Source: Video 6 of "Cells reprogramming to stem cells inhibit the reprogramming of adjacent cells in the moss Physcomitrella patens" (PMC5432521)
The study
In this moss, differentiated leaf cells facing a cut were already known to be able to turn into chloronema apical stem cells. The authors use a laser to kill surrounding cells in pieces of gametophore leaf, leaving chosen living cells isolated singly or in small groups, and ask whether neighbouring cells affect each other's fate.

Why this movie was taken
It follows a protonema marker in a pair of adjacent living leaf cells aligned parallel to the leaf's proximal-distal axis, with the surrounding cells ablated. The line is RM09 #35, in which GFP is expressed from the promoter of RM09, a gene expressed in protonemata but not in intact leaf cells. GFP fluorescence (green) is overlaid on bright field (grey). Single panel; the printed clock gives time after isolation, from 0 to 47 h. The methods give imaging intervals of 10 or 20 min; the interval between movie frames is not stated. Scale bar 20 µm.

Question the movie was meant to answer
Is the RM09 promoter active in either cell of the pair, when, and how does this relate to what each cell does?

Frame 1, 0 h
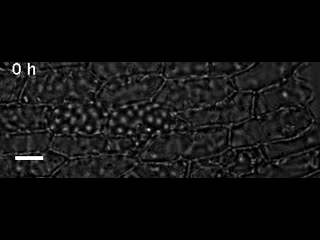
The moss leaf blade is a sheet one cell thick, so each cell normally touches living neighbours on all sides through shared walls. Here the laser has left just two living cells, joined end to end along the leaf's proximal-distal axis. Each is packed with rounded chloroplasts spread through its cytoplasm, while the surrounding cells are mostly pale, emptied compartments whose walls still stand. A few of these hold faint granules, probably remnants of dead contents.

Intact leaf cells are differentiated and do not divide, but other work shows that those facing a cut can re-enter the cell cycle and become chloronema apical stem cells, which grow from the tip and divide to rebuild a filament. Both survivors now border dead cells on most sides, so both should have a wound-like cue, yet they still share one living contact across their common end wall. The experiment asks whether that contact lets one cell influence the other's fate.

Neither cell shows detectable RM09 promoter activity: no GFP is visible above the bright-field image. That fits cells still in the leaf state, with no protonema programme switched on. Neither has bulged or divided, so at isolation the two look equivalent, and nothing yet predicts which, if either, will reprogram.

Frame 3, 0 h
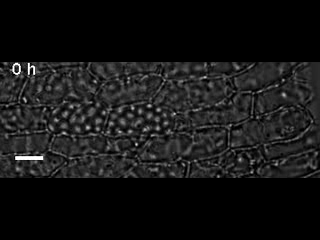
Both survivors stay in the leaf state over this interval, which is under an hour because the clock still reads 0 h. Neither shows detectable RM09 promoter activity, and neither bulges or divides. Their chloroplasts shift position slightly while the remnants in the dead neighbours stay almost still. This suggests that the two cells remain alive, with a working cytoskeleton repositioning their organelles, though some of the shift could come from refocusing.

The cell nearer the visible edge of the leaf piece holds a rounded body with a dark centre among its chloroplasts, probably the nucleus and its nucleolus; it is faint at first, then clearer, and stays in one place. Nothing in the frames tells which of the two cells lies toward the leaf tip. The contents of both cells also lie closer to their shared end wall, which is now distinct. They may be regaining turgor after the ablation, but sharper focus could explain this too. The missing GFP is expected this early, since reprogramming must first activate the promoter and then accumulate enough protein to see. The pair still looks equivalent.

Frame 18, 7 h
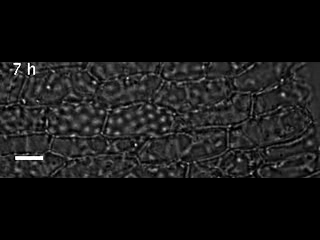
Both survivors remain undivided leaf cells at 7 h, and neither shows RM09 promoter activity above the bright-field image. Seven hours of isolation has therefore not produced a detectable protonema programme in either cell. The cells could already be responding through wound signalling, chromatin changes or early transcription, but this reporter would not show those steps, and GFP also needs time to accumulate and mature.

The chloroplasts in both cells keep changing places while the dead neighbours' remnants hardly move, so both cells are probably still transporting organelles along their cytoskeleton. The contents, rounded at the outer ends of the pair at the start, now fit more squarely against the side and end walls. This strengthens the idea that the protoplasts are recovering turgor after ablation, though a focus shift, which also softens the chloroplasts, may contribute. Neither cell bulges, so no tip growth has begun and the pair still looks equivalent.

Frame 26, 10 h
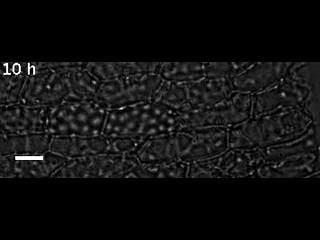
Ten hours after isolation, both survivors are still undivided leaf cells with no detectable RM09 promoter activity, so neither shows a protonema programme yet. Neither has bulged into a dead neighbour, and no new wall crosses either cell.

Inside, both cells keep rearranging their chloroplasts back and forth without a lasting direction, while the remnants next door stay put. In the cell nearer the leaf piece's edge, a small dark spot in a paler, chloroplast-poor area keeps the place it has held since the start and is clearest at 8 to 9 h. It is probably the nucleolus, so this cell's nucleus seems to be held in position while chloroplasts shuffle around it. The spot loses contrast at 10 h, most simply because of a small change in depth or focus; nothing suggests that mitosis is starting.

The chloroplast-filled contents of the other cell look rounded again at its outer end, which weakens my earlier suggestion of steady turgor recovery; chloroplast movement or focus may explain that change.

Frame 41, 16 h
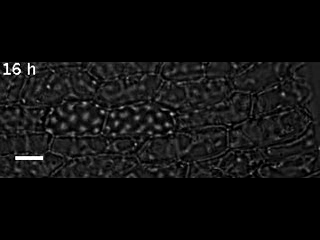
Both survivors remain undivided leaf cells with no detectable RM09 promoter activity at 16 h, so any reprogramming is still at a stage this reporter cannot show. In the cell nearer the leaf piece's edge no new wall has appeared, and a small dark spot like the earlier nucleolus shows now and then at the same place. Its nucleus has probably stayed there, going in and out of clear view, without entering division.

The chloroplasts are redistributing within both cells. From about 11 h, more of them lie flattened along the side and outer end walls, where they appear edge-on, and by 14 to 16 h those facing the viewer are more clearly separated. Chloroplasts probably occupy a thin layer of cytoplasm around the large vacuole, with the cytoskeleton repositioning them, although a change of focal plane could expose the edge layer too. The contents now reach the bowed side walls, consistent with intact turgor pressing against dead neighbours. Neither cell has begun a localized outgrowth.

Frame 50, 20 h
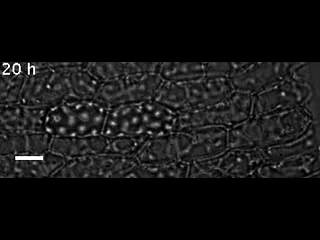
Both survivors are still undivided leaf cells at 20 h, with no detectable RM09 promoter activity, no new wall and no localized outgrowth. Any protonema programme therefore remains below what this reporter can show.

The pair still looks equivalent. The mid-cell chloroplasts of the inner cell, the one farther from the leaf piece's edge, become broader and softer, but those of its neighbour and the dead tissue lose contrast by a similar amount. Refocusing is therefore the likelier cause, and the inner cell's side walls keep their place, so there is no sign that it is swelling sideways. From about 17 h, a small ring with a dark centre also appears near this cell's outer end and stays there. It is about the size of a chloroplast, so it could be a chloroplast seen at another depth or part of the nucleus.

The other cell keeps many distinct chloroplasts, which continue to shift. Neither cell can yet be called the future stem cell.

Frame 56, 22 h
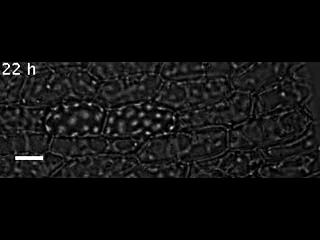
Both survivors remain undivided leaf cells at 22 h, with no detectable RM09 promoter activity, no new wall and no outgrowth. The protonema programme is therefore still not visible in either cell almost a day after isolation.

The inner cell's mid-cell chloroplasts stay soft and broad while those of its neighbour and the dead tissue sharpen slightly, and those along its side walls stay crisp. Its mid-cell chloroplasts therefore probably lie at a different depth from its neighbour's. Its side walls have not moved, so this does not point to sideways swelling. Its small ring fades after about 21 h, so it was probably a chloroplast that drifted out of focus and not a lasting structure.

In the other cell, chloroplasts make only short local shifts. A broad, blurred body near the shared wall stays in place and lengthens slightly; it is probably overlapping or dividing chloroplasts at another depth.

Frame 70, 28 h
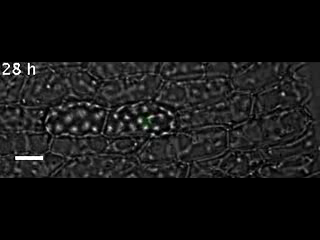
The cell nearer the leaf piece's edge has now switched on the RM09 promoter, the first sign in this movie that either survivor has entered a protonema programme. Its GFP is barely hinted at around 24 h, faint but recognisable at 25 h, and stronger by 27 to 28 h. Transcription must have started earlier, because GFP has to be made and mature before it shows. The partner has no detectable signal, so the pair is no longer equivalent, though this alone does not show that one cell is inhibiting the other.

The GFP stays in a compact patch, which shifts about 4 µm toward mid-cell as chloroplasts rearrange around it. It probably marks the nucleus or the cytoplasm around it, in which case the nucleus is moving. Neither cell has divided or bulged, so promoter activation precedes any visible stem-cell behaviour here.

The partner's mid-cell chloroplasts only sharpen and soften together with the whole field, and its side walls keep their place, so this cell shows no sign of swelling.

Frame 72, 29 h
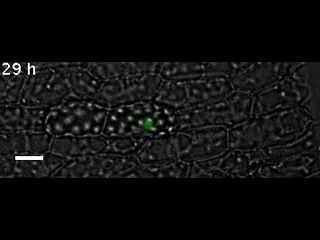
The cell nearer the leaf piece's edge is building up the RM09 promoter's product: its GFP becomes clearly stronger within about an hour, while its partner still shows none. A rise continuing over several hours fits sustained promoter activity, with new GFP maturing faster than it is lost. The step here is rather abrupt, so part of it may come from the labelled region moving into better focus or chloroplasts shifting off it.

The signal is now a more compact patch about 7 µm across, a plausible size for a nucleus, which supports a nuclear or perinuclear location without proving it. It moves only a couple of micrometres and does not continue toward mid-cell, so the earlier shift is not yet evidence of directed nuclear migration. Chloroplasts around it keep rearranging, and several that lay edge-on along the walls now appear as dots.

Neither cell has divided or bulged, so the reporter still leads any visible stem-cell behaviour.

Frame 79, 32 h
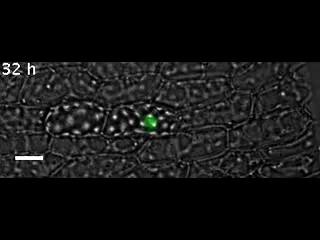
The cell nearer the leaf piece's edge is committing more strongly to RM09 promoter activity: its GFP changes little from 29 to 30 h, then brightens clearly by 31 h and stays high at 32 h, more than double its level at 29 h. Its partner, sharing the same end wall and also bordered by dead cells, still shows none, so the difference between the two has lasted about seven hours. That fits one cell entering the protonema programme first, but cannot tell inhibition of the partner from a simple difference in timing.

The labelled region has become rounder and broader, from about 6 to 8 µm across at half its peak brightness, and it barely moves while chloroplasts rearrange around it. Several chloroplasts stay close to its edge, as expected around a nucleus held in a pocket of cytoplasm. Nuclear expansion is an early reprogramming feature in isolated pairs (PMC6511839), and the broadening would fit it, although fewer overlying chloroplasts could also make the region look larger.

This cell's outer end looks less distinct and slightly more tapered, but that is not yet a convincing outgrowth. Neither cell has divided.

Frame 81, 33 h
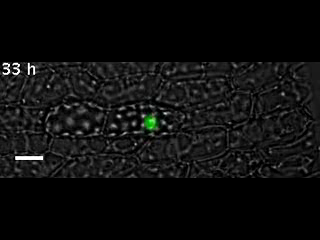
The cell nearer the leaf piece's edge keeps accumulating GFP from the RM09 promoter, and it may now be starting to grow at its outer end. Its labelled region brightens by about half over this hour or so but stays in place while chloroplasts change position around it, consistent with a nucleus held in position and a promoter that is still active. Its partner still shows no signal.

At the outer end, the tapered, indistinct edge noted at 32 h gives way to a rounded boundary that lies a few micrometres farther out by 33 h. Just behind it is a finely granular zone with few chloroplasts. Moss tip-growing cells typically keep large chloroplasts back from a vesicle-rich apex, so this could be an early growth site forming at the end away from the living partner. The shift is small, though, and refocusing could also bring this edge into view, so it needs to continue before it counts as an outgrowth. No new wall has formed in either cell.

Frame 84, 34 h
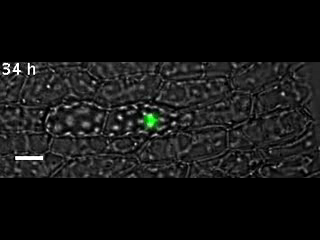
The cell nearer the leaf piece's edge is now probably starting tip growth from its outer end, away from its living partner, which strengthens the suggestion made at 33 h. The rounded boundary there advances by roughly another 4 µm within about an hour and becomes a small dome overlapping the dead neighbour. Behind it, chloroplasts that lined both side walls now converge toward the narrowing end, while the dome itself holds few. Turgor is probably pushing out a locally softened wall as vesicles deliver new material, though neither process is visible here. Most other walls stay equally sharp, so refocusing alone is a less likely explanation, but the dome must keep extending to settle it.

This cell's RM09 promoter product rises by about another quarter, then levels off, and remains in place as chloroplasts shift around it. The nucleus, if that is what it marks, has not followed the new tip. No new wall is visible, so growth seems to be preceding division. The partner still shows neither GFP nor outgrowth.

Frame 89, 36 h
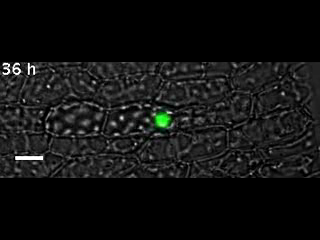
The cell nearer the leaf piece's edge is now moving its probable nucleus toward the outgrowing end, so the nucleus, which had not followed at 34 h, appears to be following after a delay. The labelled region shifts about 8 µm away from the living partner, most of it early in the interval and only slightly by 36 h, and settles where the cell narrows. Local chloroplast shuffling alone would not easily explain such a one-way move. The cytoskeleton probably carries the nucleus, as in other moss tip-growing cells, where its position may help set the next division site.

RM09 promoter product also reaches its highest level so far, in a rounder, more even patch, though better focus may add to that.

The dome's edge is no longer distinct, but growth continues: fresh granular material keeps replacing the unchanging remnants of the dead neighbour, and this disturbed zone advances by about 5 µm over the two hours, to roughly 20–25 µm beyond the cell's old outer end. No new wall is visible, and the partner still shows neither GFP nor outgrowth.

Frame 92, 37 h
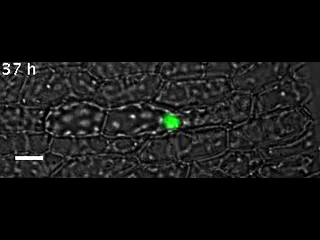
The cell nearer the leaf piece's edge is still carrying its probable nucleus toward the outgrowth. After pausing at the start of the interval, the labelled region advances about 6 µm, mostly in the last step. This second one-way move, away from the living partner, strengthens the case for directed transport over chloroplast jostling. The region now nearly fills the narrowing end of the cell and straddles its old outer end, at the neck of the outgrowth.

The rest of the cytoplasm seems to be polarising with it. Fewer chloroplasts remain in mid-cell, and those along both side walls now form two lines converging on the labelled region, with bright bodies just behind and ahead of it. Chloroplasts and cytoplasm are probably shifting toward the growing end while the vacuole fills the space behind, although some chloroplasts may simply have left focus.

RM09 promoter product stays high without a clear further rise. The tip's outline remains indistinct, but the disturbed zone over the dead neighbour advances by about 7 µm in little more than an hour, so tip growth is continuing. No new wall is visible. The partner keeps dispersed chloroplasts, with no GFP or outgrowth.

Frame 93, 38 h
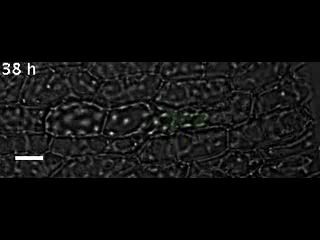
The cell nearer the leaf piece's edge has probably entered mitosis. Its RM09 promoter product, a compact bright patch at 37 h, is by 38 h a faint haze spread to both sides of the neck, through the end of the old cell and much of the outgrowth. Promoter shut-off could not redistribute existing GFP like this, and focus loss alone would not easily make it spread so far. Nuclear envelope breakdown would, by releasing GFP held in the nucleus and diluting it in the cytoplasm. This supports a mainly nuclear signal.

The haze and the chloroplasts along its edges also outline the outgrowth as a narrow tube for about 25 µm past the cell's original outer end, and disturbed contents of the dead neighbour reach roughly 30–35 µm, so a chloroplast-poor apex probably lies ahead. Tip growth is now convincing, and the nucleus had already moved to the neck of this tube before the change.

I cannot see a spindle, but a faint, brighter band crosses the neck, which could be an early cell plate. If this is mitosis, GFP should re-collect in two daughter nuclei. The partner still shows neither GFP nor outgrowth.

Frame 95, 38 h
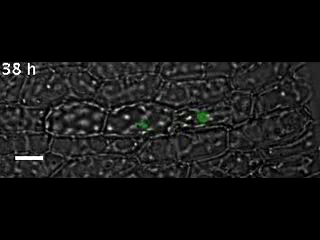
The cell nearer the leaf piece's edge has completed nuclear division and is partitioning itself in two, confirming the mitosis suspected in the last note. Its RM09 promoter product re-collects from the haze into two patches within an hour, as expected if GFP is imported into re-formed daughter nuclei. A new cross wall appears between them, across the neck at about the cell's original outer end. A slightly brighter band lay there in the haze, so the phragmoplast may already have been building the cell plate. The nucleus had come to rest at this same neck before mitosis, so the wall formed about where it divided.

The tip-side nucleus stays in place and brightens into a round patch, while the other moves a few micrometres back into the old leaf-cell body, leaving them roughly 40 µm apart. Its fainter, irregular signal may reflect slower import, greater depth or overlying chloroplasts, so it does not show weaker promoter activity.

The outgrowth is now a separate tip cell, probably the new chloronema apical stem cell, although further growth and division must confirm that. The partner remains undivided, without GFP.

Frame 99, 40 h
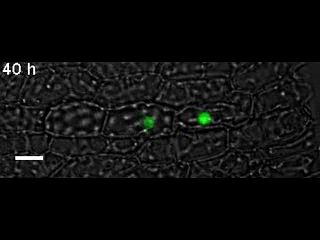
Both daughters are rebuilding interphase nuclei after the division, and each recovers a compact RM09 promoter signal. The tip-side nucleus brightens sharply around 39 h and stays bright. Its sister becomes rounder and brightens at the same time, about threefold to fourfold like the tip-side nucleus, but remains fainter throughout. Similar relative rises suggest that import is not much slower there; greater depth, overlying chloroplasts or a smaller share of the GFP could explain the difference. Import of GFP released at mitosis could explain the early rise, with new synthesis probably adding to it. Inherited protein means that signal in the leaf-body daughter does not prove its promoter is still active.

The leaf-body nucleus also moves about 4 µm back toward the new wall, mostly in one step, then stops, while the tip-side nucleus stays nearly in place. The wall is now clear and spans the neck. The tip cell's base rounds inward against it, suggesting turgor is shaping a separate cell.

The tip's outline is indistinct, but its contents now reach roughly 45 µm beyond the wall, so growth has continued through and after division. The partner still shows no GFP, division or outgrowth.

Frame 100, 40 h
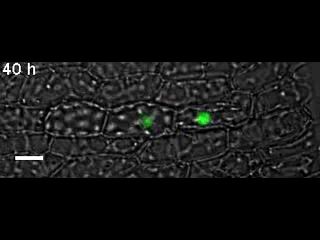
Both daughters appear to be settled in interphase, and little changes in under an hour. The tip-side nucleus keeps its strong, round RM09 promoter signal and stays in place. Its sister in the leaf-body cell drifts only about 2 µm back toward the old partner and looks slightly dimmer and patchier. Chloroplasts shuffling over and around it probably break up the signal, so this is not evidence that its promoter is shutting off. The small reversal also suggests that its earlier move toward the new wall was repositioning after division rather than the start of a lasting migration.

Chloroplasts in the leaf-body cell and in the partner look brighter, but so does the dead tissue, so this says nothing about the cells. The new wall stays put, and no further division is visible. The tip cell's front is still too indistinct to show growth over so short a time, and the partner has neither GFP nor an outgrowth.

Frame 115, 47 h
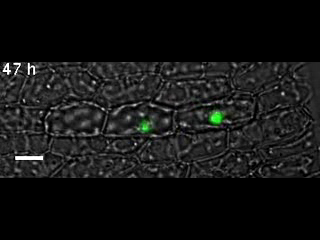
The new tip cell is filling out inside the space left by the dead neighbour, while its nucleus follows the outgrowing end. By 47 h its side walls have spread apart toward the front, and its contents reach roughly 55 µm from the new cross wall, close to the dead cell's far end wall. Growth is uneven: the front hardly advances between about 42 and 45 h, then moves on to the far end. Turgor is probably widening the cell until the old walls confine it. Its nucleus moves about 9 µm away from the cross wall, with a pause around 43 to 45 h, so nucleus and front slow together. Its strong RM09 promoter signal and continued polarity support chloronema apical stem cell identity, though no second division is seen.

The sister nucleus dims and blurs around 43 h, then recovers as one compact patch nearer a side wall. A change in depth is likelier than mitosis or promoter shut-off.

The original partner ends with no GFP, division or outgrowth. The pair has therefore split into one reprogrammed and one quiescent cell, consistent with inhibition between neighbours, but one pair cannot prove it.

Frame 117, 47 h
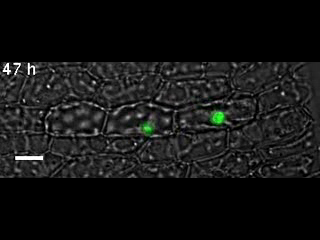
The pair ends the movie in the same split state, with only small movements inside the living cells in under an hour. The tip cell keeps a strong, round RM09 promoter signal. Its nucleus holds still, then shifts about 1 µm toward the outgrowing end, too little to show by itself that the earlier migration continues. The tip cell's contents now extend to the far end wall of the dead neighbour's compartment, so further advance would have to pass or push against that wall.

The sister nucleus first settles slightly closer to the side wall, then moves between 1 and 2 µm toward the new cross wall and dims a little. A change in depth or overlying chloroplasts probably explains the dimming, since GFP is unlikely to be lost that fast.

The original partner's chloroplasts show no clear change, and it still shows no GFP, outgrowth or division. Promoter activity therefore appeared only in the cell that reprogrammed, roughly 8 to 10 h before its outgrowth and 13 h before its division. Whether the partner was inhibited or merely slower needs more pairs and single-cell controls.

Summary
Leaf cells of this moss keep a latent ability to become stem cells. Here two neighbours were isolated together, and only one used it. For about 24 h both stayed undivided, rearranging chloroplasts with no detectable RM09 promoter activity. The cell nearer the visible edge of the leaf piece then showed GFP, doubtful at 24 h and clear by 25 h, which strengthened to about 36 h. The frames do not show which cell lay toward the leaf tip. A dome formed at its outer end at 33–34 h, away from its living partner, and grew into the dead neighbour's compartment. Its labelled nucleus moved up to the neck of the outgrowth at about 35–37 h. At 38 h the GFP dispersed, then re-collected in two daughter nuclei as a new wall formed at the neck, consistent with mitosis and cytokinesis. By 47 h the tip cell had nearly filled the dead compartment, reaching over 55 µm from the new wall, its nucleus well forward, as expected of a probable chloronema apical stem cell. The partner never showed GFP, outgrowth or division.

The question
The RM09 promoter becomes active in one cell of the pair only. Both are negative at 0 and 20 h, and one is positive from about 25 h and strong at 33 h. GFP precedes the first outgrowth by 8–9 h and division by about 13 h, so it marks the reprogramming cell before its shape changes. The 38 h frame shows the dispersed signal on both sides of the neck, and the 47 h frame shows both labelled daughters beside the unlabelled partner. The movie answers clearly for this pair, within the reporter's detection limit and up to 47 h. It answers only partly on mutual influence: inhibition fits, but so does a slower partner. Other work reports that almost all singly isolated cells reprogram but only one of an isolated pair does, and that both start with early features such as nuclear expansion before one reverts (PMC6511839). A silent RM09 reporter therefore does not mean the partner made no early response.

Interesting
1. *Nucleus and wall position.* The nucleus moved about 14 µm to the neck, straddling the old cell end just before mitosis, and the new wall formed there. Nuclear or spindle position may set the boundary between stem cell and leaf-cell body; in moss gametophore initials a displaced spindle shifts the division plane (PMC9072379). The movement and match are fairly certain, the causal role a guess. Image microtubules and nuclei, and disrupt the cytoskeleton briefly before division.

2. *GFP in the non-tip daughter.* The leaf-body daughter still carried GFP about 9 h after division. It may keep the protonema programme or merely hold inherited protein. The signal is certain, its cause open; in the paper's single isolated RM09 cell the equivalent daughter is still labelled at 72 h, more than a day after division. A destabilised reporter or photobleaching followed by recovery would distinguish these.

3. *Growth away from the living partner.* The outgrowth used the end facing a dead cell and seemed confined by that cell's walls. Contact, leaf polarity or wall mechanics could set its direction. Confidence is low from one pair, although the RM55 pair filmed for the same paper behaves alike. Compare single cells with pairs in which the opposite member reprograms, and ablate the partner at different times.

